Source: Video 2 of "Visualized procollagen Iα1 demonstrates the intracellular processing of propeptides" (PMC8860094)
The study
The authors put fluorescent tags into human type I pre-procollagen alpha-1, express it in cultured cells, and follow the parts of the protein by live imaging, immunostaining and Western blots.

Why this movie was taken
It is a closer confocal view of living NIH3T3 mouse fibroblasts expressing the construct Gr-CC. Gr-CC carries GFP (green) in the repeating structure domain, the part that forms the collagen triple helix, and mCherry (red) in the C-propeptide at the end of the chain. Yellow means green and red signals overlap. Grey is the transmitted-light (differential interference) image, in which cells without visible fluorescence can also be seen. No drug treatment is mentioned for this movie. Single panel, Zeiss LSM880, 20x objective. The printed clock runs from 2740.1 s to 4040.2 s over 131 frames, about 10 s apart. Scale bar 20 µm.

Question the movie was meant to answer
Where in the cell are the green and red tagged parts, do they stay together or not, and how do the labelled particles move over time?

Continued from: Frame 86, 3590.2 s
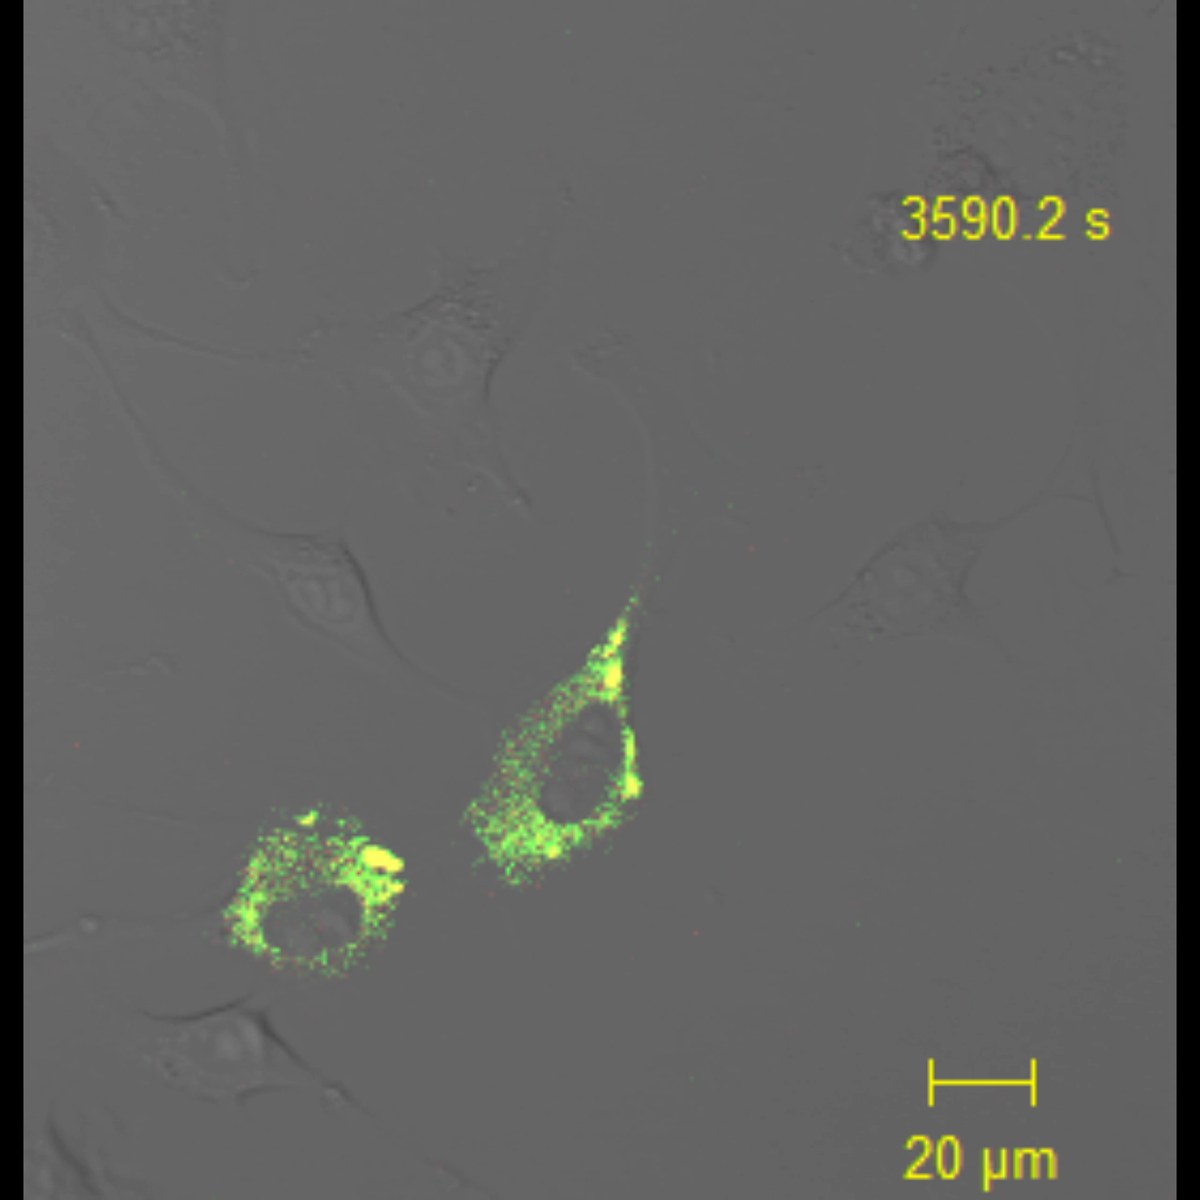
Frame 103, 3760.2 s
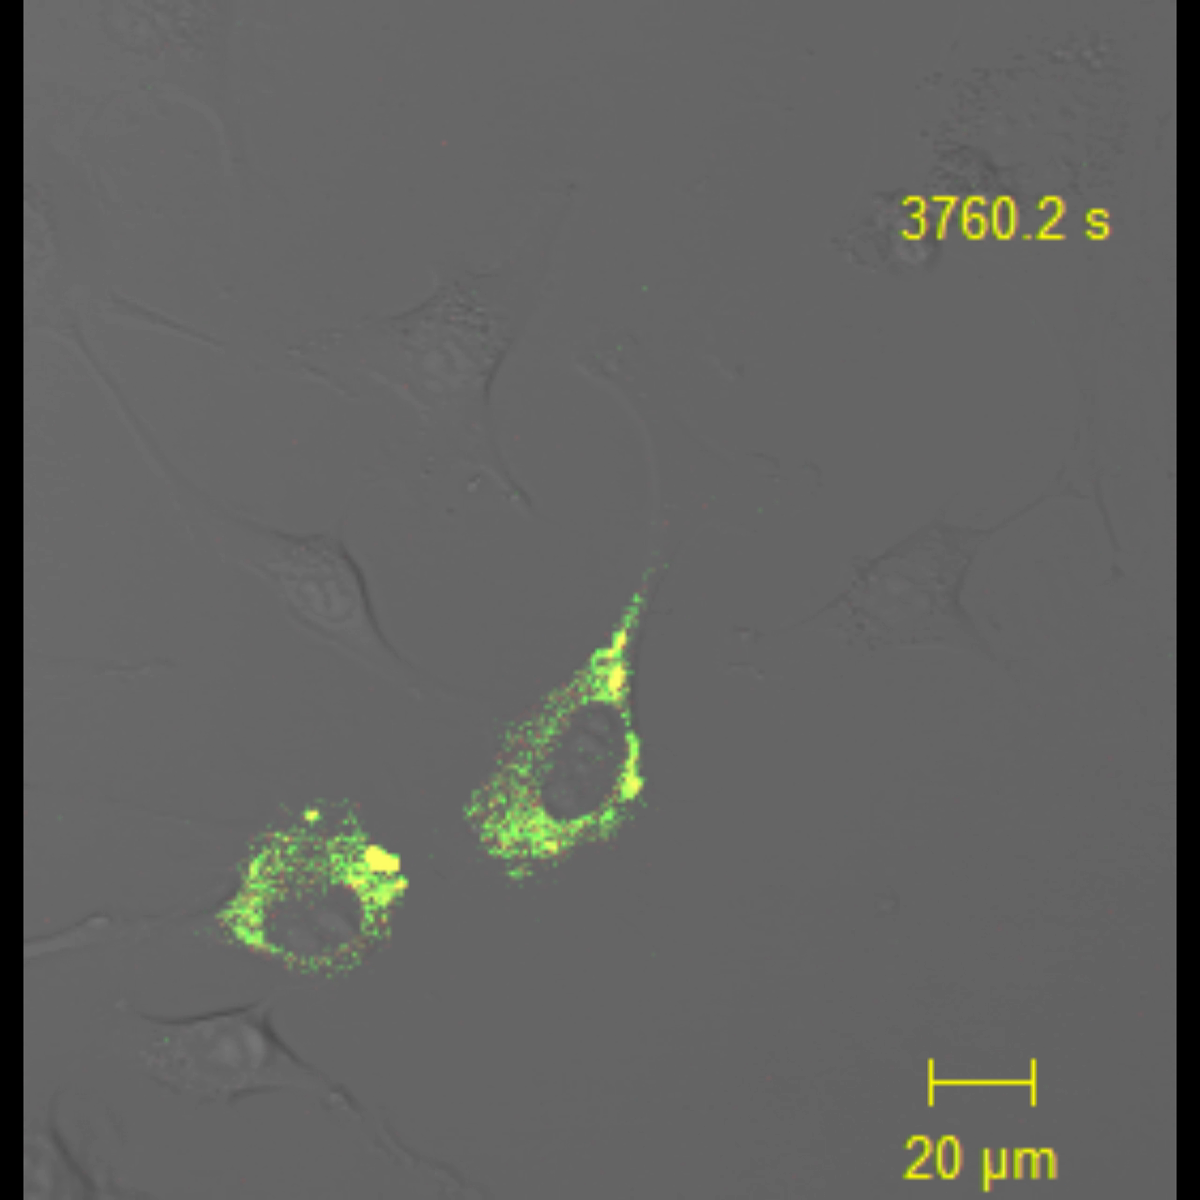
The compact fibroblast keeps its nucleus nearly still while its rear cytoplasm narrows into a point. GFP-rich material beside the nucleus edges outward by about 1 µm while the boundary just below it draws in by more than 1 µm. Above the point, a thin strand seen in transmitted light runs out from the cell's rear. If that strand belongs to this cell, ER and small carriers are probably filling its base, so the rear would be remodelling into a tail rather than simply retracting. The small body at the upper margin rounds up and stays double-labelled, and the store's two lobes remain close together with GFP and mCherry in both.

The elongated fibroblast keeps labelled cytoplasm in its narrow process, where GFP now forms a more continuous strand, although the total there has risen only slightly. Along the nuclear flank its upper streak slides closer to the lower spot, from about 6.5 to 5 µm, and the bridge between them strengthens. Cisternal membranes converging, or carriers clustering there, could explain this; transmitted-light contrast also changes, so a small focus shift may contribute. The nucleus shifts by well under 1 µm toward that flank. Neither cell shows resolvable parting of the domains or release of procollagen.

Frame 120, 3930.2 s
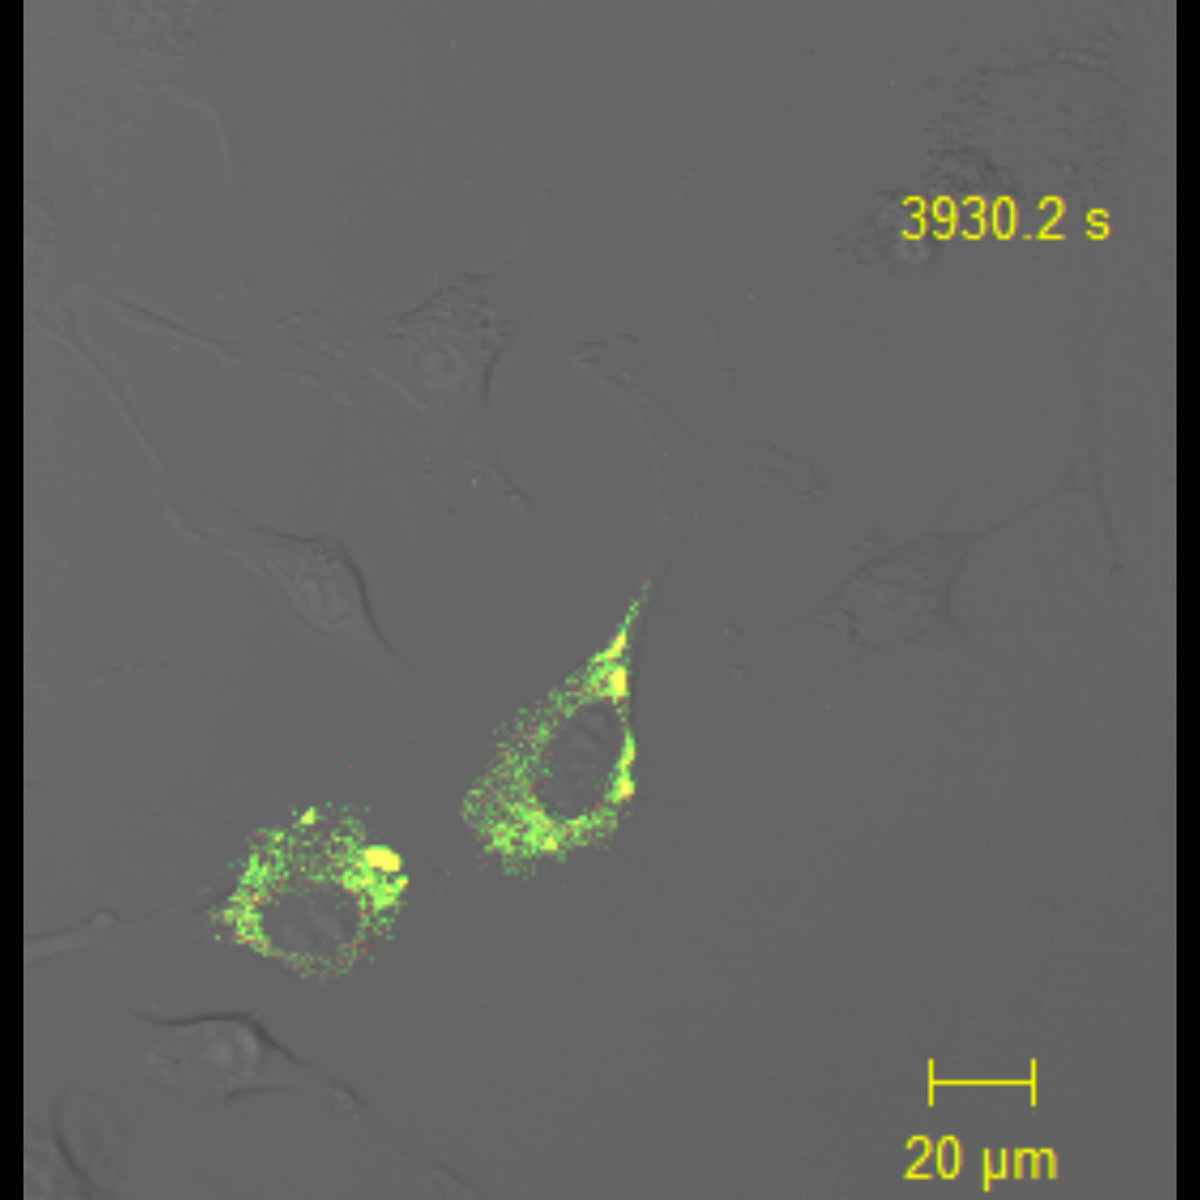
The elongated fibroblast draws in its thin side and edges toward the compact cell, which largely holds position. The flank material and margin shift inward by a little over 1 µm, mostly late in the interval, the nucleus moves about 0.5 µm the same way, and the facing margin of the broad end advances about 1 µm, so this is displacement or reshaping of the whole cell more than a local pinch. The two double-labelled flank swellings remain joined by a narrow bridge that strengthens further before thinning slightly, and they now lie only about 4 µm apart. Cortical contraction, perhaps with redistribution of membrane within the compartment, would explain this, though a focus change could alter the bridge. The GFP strand in the process persists with little change.

In the compact cell, the labelled rear point flickers and looks sparser, but it does not retreat, and the upper rear boundary edges outward by almost 1 µm. This fits continued slow filling of the rear, without showing carriers running into the strand beyond it. The small body at the upper margin changes shape repeatedly but stays in place, so it behaves as a deformable, slow compartment. Its signal and that of the store's lower lobe vary in their GFP weighting, but this is within flicker and does not show cleavage. The largest stores remain double-labelled, and neither cell visibly releases procollagen.

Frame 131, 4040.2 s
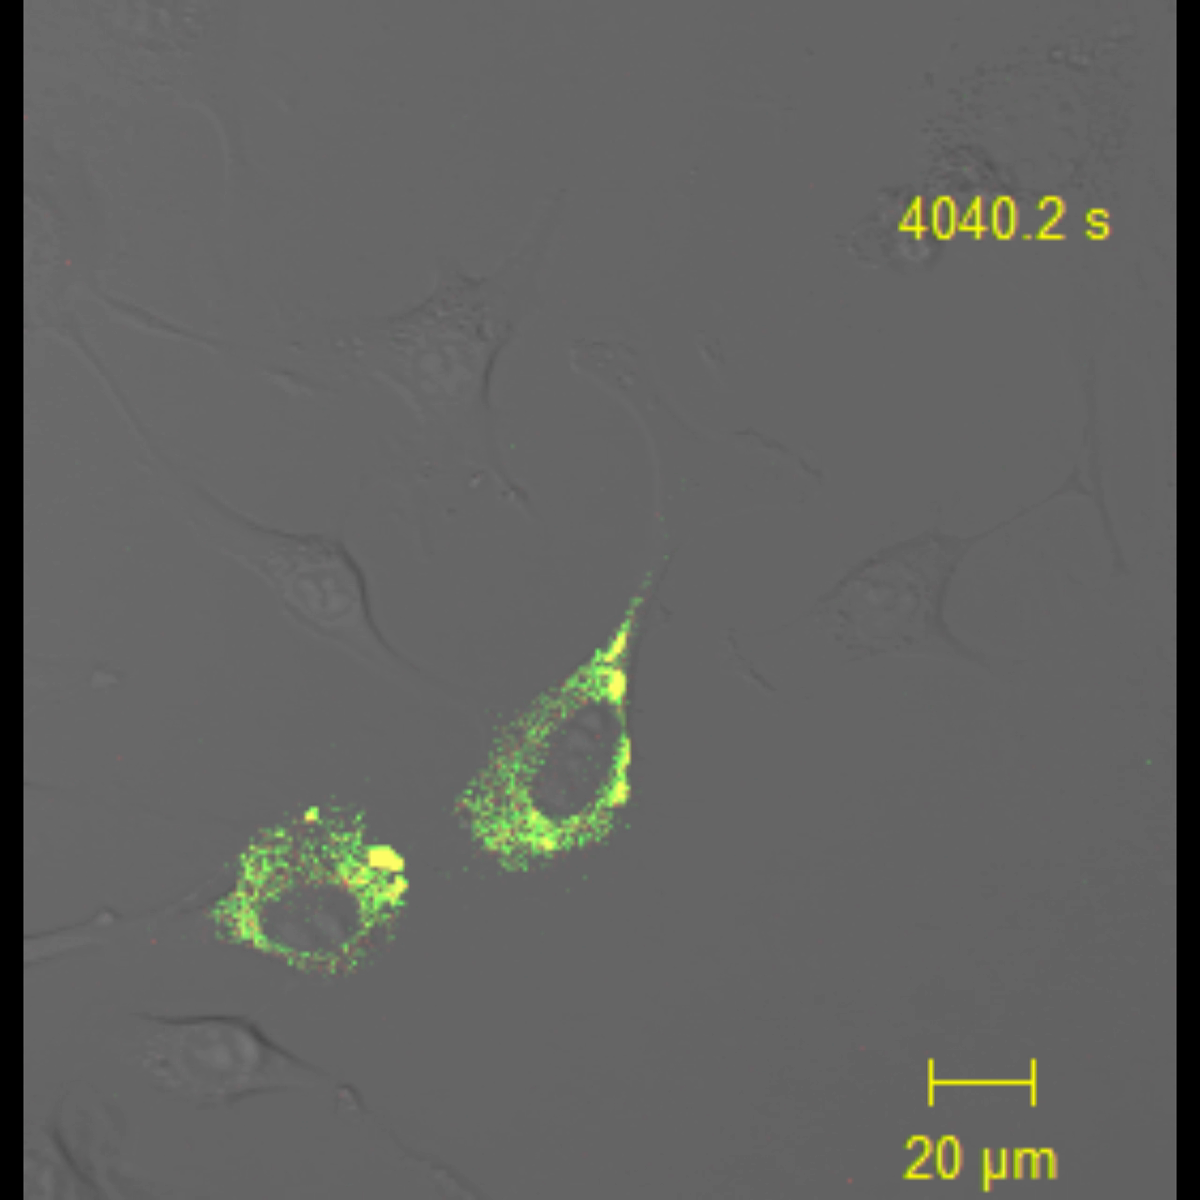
The elongated fibroblast keeps edging toward the compact cell. Its flank store moves inward by about 1 µm and its nucleus by about half that, while the GFP-rich broad end moves outward by 0.5–1 µm. Slow actomyosin-driven displacement or reshaping could explain this. The two flank swellings persist and move slightly apart again, though the bridge between them still varies. The GFP strand in the thin process fades by roughly 40%, so its labelled contents have partly withdrawn or the process has left the focal plane; nothing appears beyond its tip to suggest release.

The compact cell's nucleus and dense store hold nearly still, and its labelled rear edges outward by about half a micrometre. The store's lower lobe and the small body at the upper margin both look clearly double-labelled, with no progressive loss of C-propeptide.

Over the whole movie, the large stores deform and drift but keep helix domain and C-propeptide together, total GFP and mCherry in each cell stay nearly constant, and no release is seen. In the fine meshwork mCherry keeps a steady proportion to GFP, so the two domains share that space too. Overlap at this resolution cannot show that they are still joined, and signal near the display limit hides the true ratio in the stores, so limited cleavage and export by small, fast carriers remain possible.

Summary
Two NIH3T3 fibroblasts hold Gr-CC procollagen in dense stores and in a finer meshwork, and both pools carry GFP (helix domain) and mCherry (C-propeptide). The stores lie beside the nucleus of the compact cell, and along the nuclear flank and process base of the elongated cell. They may be Golgi or swollen ER, but no organelle marker tests this. The meshwork, probably ER and small carriers, flickers from image to image mostly through noise, while its underlying pattern changes over minutes.

From 2740.1 to about 3250 s the compact cell shifts toward the elongated one, its nucleus and store moving together by more than 3.5 µm (about 0.4 µm per minute), so that displacement is cell movement rather than vesicle transport. Its nucleus then slows sharply, moving only about 1 µm more by 3590 s, while the store and a small body on the upper margin advance further. By 3760 s its labelled rear narrows into a point. In the elongated cell, the nucleus moves about 3 µm toward the tapering process, the far edge of the broad end draws in, and two double-labelled flank concentrations converge from about 12 to 4 µm apart by 3930 s, then part slightly. The large stores persist to 4040.2 s, still double-labelled, without visible release.

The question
The movie answers partly. Both tagged parts lie in the cytoplasm around largely unlabelled nuclei. They stay together in the large stores throughout (2740.1, 3420.2 and 4040.2 s). In the meshwork mCherry is dimmer but follows GFP closely, at a similar proportion over most of both cells and throughout the movie; some spectral bleed-through could contribute. The stores look more double-labelled mainly where GFP has reached its display limit, so this contrast is not evidence that the domains part in the meshwork. The mCherry-only specks are single-image events and do not mark freed C-propeptide. Only the elongated cell's thin process looks relatively poor in mCherry (about 0.3 of GFP against 0.4 in the meshwork), and its signal is faint. Large stores drift and deform over minutes, while fast carriers cannot be followed at 10 s. The movie therefore shows lasting coincidence in stores and meshwork, but neither proves nor excludes intracellular cleavage, because separated domains could share one compartment.

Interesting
1. The labelled cytoplasm of the two cells draws closer, the gap falling from about 18.5 to 12.5–13 µm, nearly all of it before about 3500 s. This could be mutual guidance or chance. I am confident of the approach but not of its cause. Tracking many pairs, with membrane and matrix labels, would test it.

2. The elongated cell's two flank concentrations converge along the nucleus while labelled material fills the gap between them. They could be parts of one Golgi-like or ER-derived compartment being gathered, or be squeezed together as the cell changes shape. The convergence is clear, its cause is a guess. Golgi and ER markers with microtubule disruption would test it.

3. A small double-labelled body at the compact cell's upper margin can be followed from the first frame. It follows that margin, not the nucleus, and looks rounder and more isolated by 3760 s. It could be a tethered carrier or an ER-derived compartment; in other cells procollagen can be captured in LC3-positive vesicles while still in the ER (PMC6331724). Retained GFP argues against a strongly acidic lysosome. Persistence is clear, but identity is a guess. Photobleaching and imaging with Sec31, LC3 and LAMP1 markers would test exchange and identity.

